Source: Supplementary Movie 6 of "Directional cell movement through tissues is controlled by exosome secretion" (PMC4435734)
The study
The authors use human HT1080 fibrosarcoma cells, in chick embryo membranes and in culture, to ask what secretion from late endosomes, including small vesicles called exosomes, does in cell migration.

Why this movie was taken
To visualise exosome secretion in cells migrating on a flat surface. HT1080 cells were transiently co-transfected with two markers and replated on glass-bottom dishes coated with fibronectin (1 µg/ml). Green is pHLuorin-CD63: CD63 is a marker of multivesicular endosomes and exosomes, and the pH-sensitive GFP sits in its first extracellular loop, so it is quenched in acidic late endosomes and bright at the neutral pH outside the cell. Red is mCherry-paxillin, an adhesion marker. No knockdown or drug is mentioned. Single merged panel, live wide-field epifluorescence, 40x/0.60 lens, 37 °C. One image every 2 min for a stated 4 h; the file has 114 frames. No clock or scale bar is visible in the first and last frames.

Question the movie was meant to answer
Where does pHLuorin-CD63 signal appear as a cell migrates, and how does its distribution compare with that of paxillin over time?

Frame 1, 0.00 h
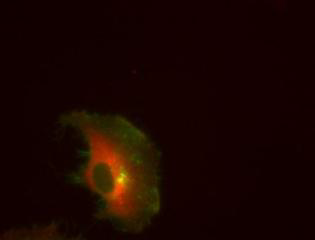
This HT1080 fibrosarcoma cell is spread on fibronectin and already looks polarised: a broad, thin lamella fans out on one side, while the nucleus sits near the opposite, concave margin, where short fibres probably mark membrane still tethered as the rear retracts. One frame cannot prove the direction of travel.

Such cells normally crawl by pushing the front forward with actin, gripping fibronectin through integrin adhesions that contain paxillin, and releasing the rear. Multivesicular endosomes carry CD63 on their internal vesicles; when they fuse with the plasma membrane, those vesicles leave as exosomes and pHLuorin, quenched in the acidic lumen, becomes bright. The movie asks where that exposure occurs relative to adhesions.

At present, pHLuorin-CD63 is weak over the lamella, slightly stronger in patches along its edge, and visible on the rear fibres, consistent with CD63 on the cell surface or on vesicles stuck there. The brightest cluster lies beside the nucleus on the lamella side. It is probably CD63 in the Golgi or in poorly acidified endosomes, so brightness there need not mean secretion. Paxillin is mostly a cytosolic pool, strongest where the cell is thick; wide-field imaging resolves few distinct adhesions, and its overlap with the cluster may simply reflect thickness.

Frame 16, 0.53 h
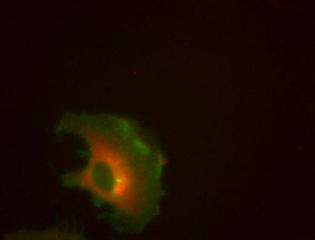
The cell stays anchored while membrane inside and at its front keeps remodelling: the nucleus hardly moves in half an hour, and the lamella margin advances only slightly on its outer side. Protrusion there is probably being nearly balanced by edge withdrawal, while adhesions still hold the rear.

The juxtanuclear CD63 cluster first stretches and branches toward the front: at about 0.07 to 0.14 h bright strands leave it, one curving as far as the lamella margin, and by 0.21 h they are gone. Paxillin shows no matching strand, so thicker cytoplasm is not enough; poorly acidified endosomes or Golgi-derived carriers moving outward could do this, or a long surface fold crossing the cell. Neither is proof of secretion. The compact cluster itself persists, dimming a little at the end.

pHLuorin-CD63 also concentrates in the lamella as short-lived streaks and patches; two bands now lie at or just behind the leading margin. Their curved shapes and turnover suit membrane ruffles, where folded surface stacks CD63 in the light path, though local exosome release could contribute.

Small paxillin-rich spots sit at the outermost edge, probably young adhesions, close to but not matching the CD63 bands. At the rear, one fibrous site has broadened into a process, and membrane beneath the nucleus briefly ruffled.

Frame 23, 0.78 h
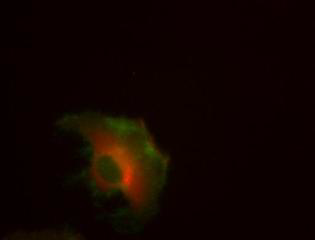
The cell is now releasing part of its rear and bringing its body forward. The process behind the nucleus shortens and collapses within a few minutes, leaving faint CD63-positive strands where it had been. As it goes, the nucleus starts toward the lamella, moving about a third of its own length and tilting, while a cleft opens in the margin beneath it. Myosin contraction pulling on weakened rear adhesions would explain this. The strands are probably retraction fibres; exosomes stuck to them or to the fibronectin are possible but unresolved.

At the front, CD63 patches still shift and reform. One now lies just inside a straight, paxillin-rich margin between two small corners, suggesting edge under tension between adhesions, although a folded edge could also concentrate paxillin.

The compact juxtanuclear CD63 cluster, still bright at 0.5 h, fades over about ten minutes, overlapping the collapse of the rear process, while lamellar CD63 stays visible, so image dimming alone is unlikely. Acidification, dispersal, or a change in cell height that moves the cluster out of focus as the rear lets go could explain it; the loss does not demonstrate secretion.

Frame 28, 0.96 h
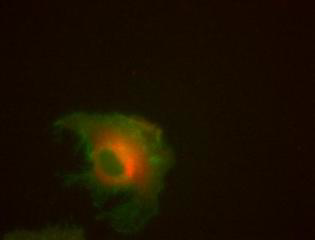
The cell is turning a previously straight stretch of its front into new protrusion, most likely by actin-driven extension. The margin between the two corners breaks up within a few minutes, and thin membrane bulges past its old line, leaving a rounder front. Paxillin-rich strips lead this outgrowth while pHLuorin-CD63 initially lies mostly behind them; later, CD63 reaches close to the new rim. This could mean young adhesions form before CD63 accumulates, but the strips shift so quickly that lifting, folding edges are at least as likely. That weakens my earlier reading of a taut edge held between adhesions. If the two channels are exposed sequentially, movement could also offset them.

A compact CD63 patch appears inside the outer lamella at the end, and could be a ruffle or local exposure.

Behind, the thick, paxillin-rich cytoplasm withdraws from the lower lamella toward the nucleus, which shifts slightly forward. The cleft narrows, and CD63-positive rear fibres persist, so release there remains incomplete.

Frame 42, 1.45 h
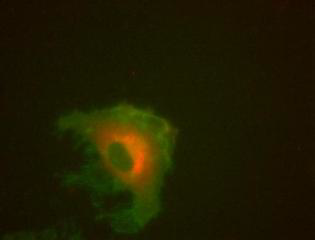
The cell is now clearly crawling: its nucleus moves steadily toward the lamella as the outer margin advances, confirming the polarity the first frame could only suggest. The front gains ground unevenly. Thin membrane spreads ahead of an arc of pHLuorin-CD63; the arc then disappears, a patch forms behind the outer corner and fades, and fine curved CD63 lines end up near the rim. Repeated actin-driven extension and ruffling fits this, though local exosome release is not excluded. Paxillin spots and strips repeatedly lie ahead of or along these CD63 zones but never persist long enough to show maturing adhesions.

Behind the nucleus, paxillin-rich cytoplasm withdraws while CD63-positive fibres stay in place, so the body is pulling away from membrane still fixed to the substrate, probably by contractility. These may be retraction fibres, with or without deposited vesicles. The lower lamella narrows into a tail as thicker cytoplasm extends into it. The neighbouring cell also recedes, leaving faint CD63-positive fibrous traces.

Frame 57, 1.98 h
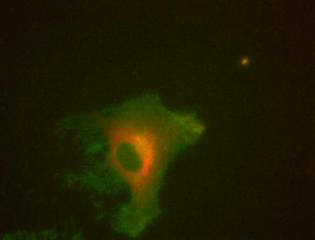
The cell is concentrating its advance at one outer corner, then releasing its rear. The broad front splits into two lobes with a concave edge between them, and the outer lobe lengthens into a pointed process, probably through local actin growth while its flanks withdraw.

pHLuorin-CD63 follows this shift. Patches within the lamella fade, a thin line forms along the process's flank, both markers briefly meet at the tip, and then a bright patch of CD63 appears just behind its paxillin-rich end. Minutes later that patch is more diffuse and reaches the tip, where the markers again partly overlap. A ruffle folding or flattening could explain this; exosome release followed by spreading is also possible.

For most of the interval the nucleus barely moves while the tip runs ahead, then it shifts forward within a few minutes as cytoplasm withdraws from the upper rear arm, leaving CD63-positive fibres. This suggests that rear adhesions were restraining the body, which jumps forward once they give way. Brighter CD63 among these fibres could be bunched membrane or deposited vesicles.

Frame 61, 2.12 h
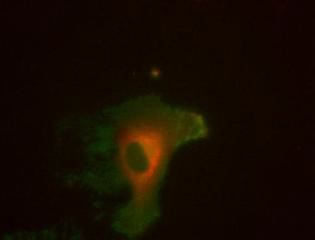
The cell body is now catching up: the nucleus advances by more than a quarter of its own length in eight minutes, while the outer process barely lengthens. The upper rear arm has just lost its remaining paxillin-rich cytoplasm, so release there, with contractility, probably frees the body. CD63-positive rear fibres stay in place as it leaves.

The tip meanwhile widens into a small, blunt lamella, probably because actin growth has spread sideways from the point. The lower flank draws into a smooth concave edge, as membrane under tension between attached regions would.

pHLuorin-CD63 rearranges between successive frames: it brightens along both flanks, gathers behind the tip, then forms a curved line that ends as a rim around the blunt front. This repeated re-forming favours ruffling over one release followed by spreading, though exosome secretion at the front remains possible. Paxillin spots lie along the tip, partly overlapping the CD63 rim, and could be young adhesions or folded edge. The rim stands out even as the whole image darkens, so its enrichment is probably real. A CD63 patch also appears briefly in the tail, so these flashes are not confined to the leading process.

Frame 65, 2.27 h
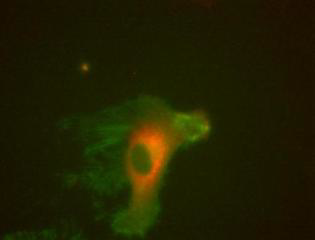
The cell keeps creeping forward, its leading tip and its nucleus now advancing by similar small amounts, while the process becomes a short, blunt lobe with remodelling edges. The earlier pHLuorin-CD63 rim thins and fades, then a bright band forms along the upper flank within one frame; by the end, CD63 outlines both flanks and part of the tip. The band is elongated and soon reshaped, which suits membrane folding or ruffling as the flanks draw in, though fusion of several endosomes there could also brighten it. The whole image brightens too, but not enough to explain this local change.

Paxillin fringes the outer tip, mostly ahead of the brightest CD63 and overlapping it in a small spot, so the markers remain neighbours more than partners.

As the nucleus and thick cytoplasm move on, the CD63-positive rear fibres behind them look straighter and more distinct. They are probably pulled taut between the advancing body and the substrate, though sharper focus could contribute.

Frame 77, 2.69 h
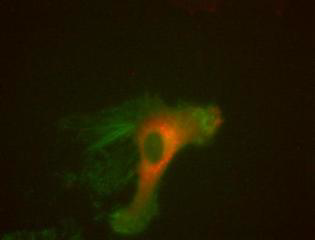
The cell keeps crawling, with an evenly advancing front and a body that then catches up. The leading lobe gains ground at a nearly constant rate as it pushes out to a paxillin-rich point and blunts again, while the nucleus, slow at first, moves more than twice as fast in the second half of the interval and turns more upright. Contractility pulling against front adhesions probably drives this. The tail thins to a stalk, but its broad end barely moves, so it is still anchored.

As the body leaves, the upper rear fibres converge into bright CD63-positive bundles behind the nucleus while their far ends stay put. This strengthens the case for tension on attached membrane, since focus alone would not gather them. Below them, a fainter CD63-positive mesh remains as the body withdraws; it may be thin membrane, retraction fibres or deposited vesicles.

At the front, the flank bands of pHLuorin-CD63 disperse, then small patches and arcs form behind the tip. Paxillin again sits mainly at the rim ahead of them, consistent with ruffling behind young adhesions; secretion remains unproven.

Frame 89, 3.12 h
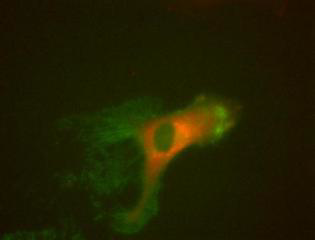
The cell keeps crawling in steps, front first and body after. The leading lobe gains ground in two short pushes, then holds while the nucleus, slow at first, moves faster toward it and paxillin-rich cytoplasm fills the lobe's base. This order suggests that new front adhesions give contractility something to pull against.

Behind the lobe's ragged paxillin-rich rim, pHLuorin-CD63 shifts from patches to broad folds, then condenses within a few minutes into bright, compact spots. Earlier bands looked more like ruffles; these spots make clustered endosome fusion more plausible, though tightly folded membrane remains possible.

At the rear, the bright CD63 bundles loosen into a fan of fine fibres even as the body advances, so my idea of steadily tightening membrane was too simple; some attachments may have slipped or been left behind. The tail thins further and its paxillin-containing core narrows, while the CD63-positive foot stays almost in place, thinning but still anchored. The fainter CD63 mesh also persists behind the body, as expected of material fixed to the fibronectin.

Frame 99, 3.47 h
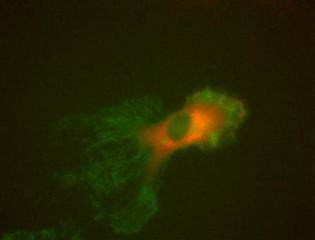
The cell is emptying its tail and pulling its body up behind a front that now widens more than it advances. Paxillin-rich cytoplasm drains out of the foot within minutes, then retreats up the stalk, while the foot's CD63-positive outline hardly moves. Contractility probably drives this withdrawal. The foot I called anchored now looks more like a footprint of thin membrane, retraction fibres or vesicles held on fibronectin, though a faint strand still joins it to the cell. The mesh and fibres behind the nucleus likewise stay put as the nucleus moves fairly steadily forward.

At the front, the compact pHLuorin-CD63 spots spread and fade within about six minutes. Signal then gathers near the tip, along the rim and finally on both flanks, including a new compact spot on the lower one. Endosome fusion followed by dispersal could do this, but so could ruffles unfolding and reforming across the broader lamella. Paxillin still edges the outer tip, mostly just ahead of CD63.

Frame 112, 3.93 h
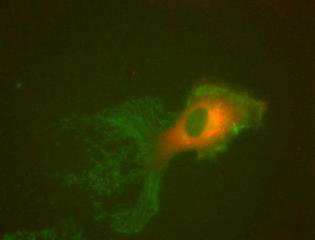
The cell takes another step, but with the order reversed: the body closes up first, then the front pushes out. The nucleus advances fastest early, while the front stays broad and rounded. It then slows as the lamella extends a paxillin-tipped point, its upper edge straightens, and its lower flank notches inward. Contractility probably drives the first phase and renewed actin growth the second.

The compact pHLuorin-CD63 spot on the lower flank disperses within minutes, and a band forms and fades behind the front. A brighter spot then builds at the notch and stays almost fixed to the substrate as the tip moves on. Local endosome fusion, leaving exosomes held there, fits better than a travelling ruffle, but membrane bunched by the withdrawing flank could look the same. No matching paxillin spot is evident.

Paxillin-rich cytoplasm leaves more of the stalk and rear arm, exposing CD63-positive fibres that stay put, extending the substrate-bound trail.

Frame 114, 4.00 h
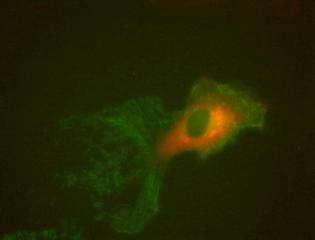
The cell holds its leading tip nearly in place while reshaping the membrane around it and drawing up more of its rear. Paxillin-rich cytoplasm retreats further from the top of the stalk, probably by contractility, but the nucleus advances only slightly. The CD63-positive fibres and footprint left behind do not move or disappear.

At the front, the bright pHLuorin-CD63 spot at the lower notch dims within one frame and is gone by the next, as the notch smooths. That weakens my preference for exosomes held there: a fold flattening explains the loss as well as secretion followed by dispersal. The image darkens, but new CD63 arcs still emerge along the upper edge and behind the tip, so dimming alone is not the cause. Paxillin remains at the outermost tip, just ahead.

The movie thus ends with two CD63 patterns: rapid turnover behind the paxillin-tipped front, and a lasting trail on fibronectin, compatible with deposited exosomes but also with retraction fibres.

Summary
This HT1080 cell crawls by extending actin-rich membrane at the front, probably gripping fibronectin through paxillin-containing adhesions, and pulling its body off a reluctant rear. At 0 h it is broad and polarised, but its nucleus barely moves for half an hour. It releases one rear process by about 0.67 h, rebuilds its front by 0.96 h and is clearly crawling by 1.45 h. Around 2 h the broad front gives way to one leading lobe. From then the tip advances fairly continuously while the body follows in steps, one of them as the upper rear arm lets go (2.0 to 2.1 h). By 4 h the nucleus has moved nearly four of its own lengths.

pHLuorin-CD63 flickers within minutes behind the leading edge, with its most compact spots near 3.12 h and again at 3.86 to 3.93 h. As paxillin-rich cytoplasm withdraws, from the upper rear arm around 2 h and the tail by about 3.2 h, a CD63-positive trail stays fixed to the substrate. Ruffling, retraction fibres and exosome release could each contribute.

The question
The movie answers partly: it shows where CD63 appears, but cannot alone show that exosomes were secreted. pHLuorin-CD63 appears beside the nucleus at first (0 h), in short-lived patches, arcs and spots at or just behind the front (0.96, 2.12, 3.12 and 4.00 h), and in a lasting trail where the cell has been (2.12 to 4.00 h). Paxillin is mostly cytosolic; its rim signal usually lies just ahead of the brightest CD63, though dim CD63 reaches the same edge and the two overlap in places (2.12 h). The trail contains no detectable paxillin. One image every 2 min in wide field cannot separate endosome fusion from folding membrane, or test which marker arrives first. Companion movies help: imaging every 6 s is reported to show CD63 enriched in ruffles but not in flat new protrusions, which supports ruffling for many bands here, while TIRF is reported to show CD63 bursts before visible adhesions.

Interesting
First, the trail records the cell's former footprint. The foot and mesh keep the same positions from 2.12 to 4.00 h, some material from about 1 h. In later work on HT1080 cells with a brighter version of this reporter, deposits lacked a plasma-membrane marker, matched small vesicles by electron microscopy, often along retraction fibres, and were greatly reduced by Rab27a knockdown (PMC7190671). Exosomes are therefore a likely part of this trail, though attached membrane may contribute. The same membrane marker and Rab27a knockdown, applied to this footprint, would show how much.

Second, the bright juxtanuclear CD63 cluster sends strands toward the front at 0.07 to 0.18 h, then fades between 0.5 and 0.67 h, overlapping release of the rear process. Acidification, dispersal or a change in height could explain the loss, and one cell cannot link it to migration. Z-stacks with Golgi and endosome markers, plus brief ammonium chloride to reveal quenched pHLuorin, would test it in many cells.

Third, small mCherry-bright spots lie beside the nucleus from about 2.2 h onward, some near weak CD63 spots. They could be mCherry in lysosomes, since it tolerates acid, or thick cytoplasm; my confidence is low. A lysosome marker and mCherry alone would help decide.

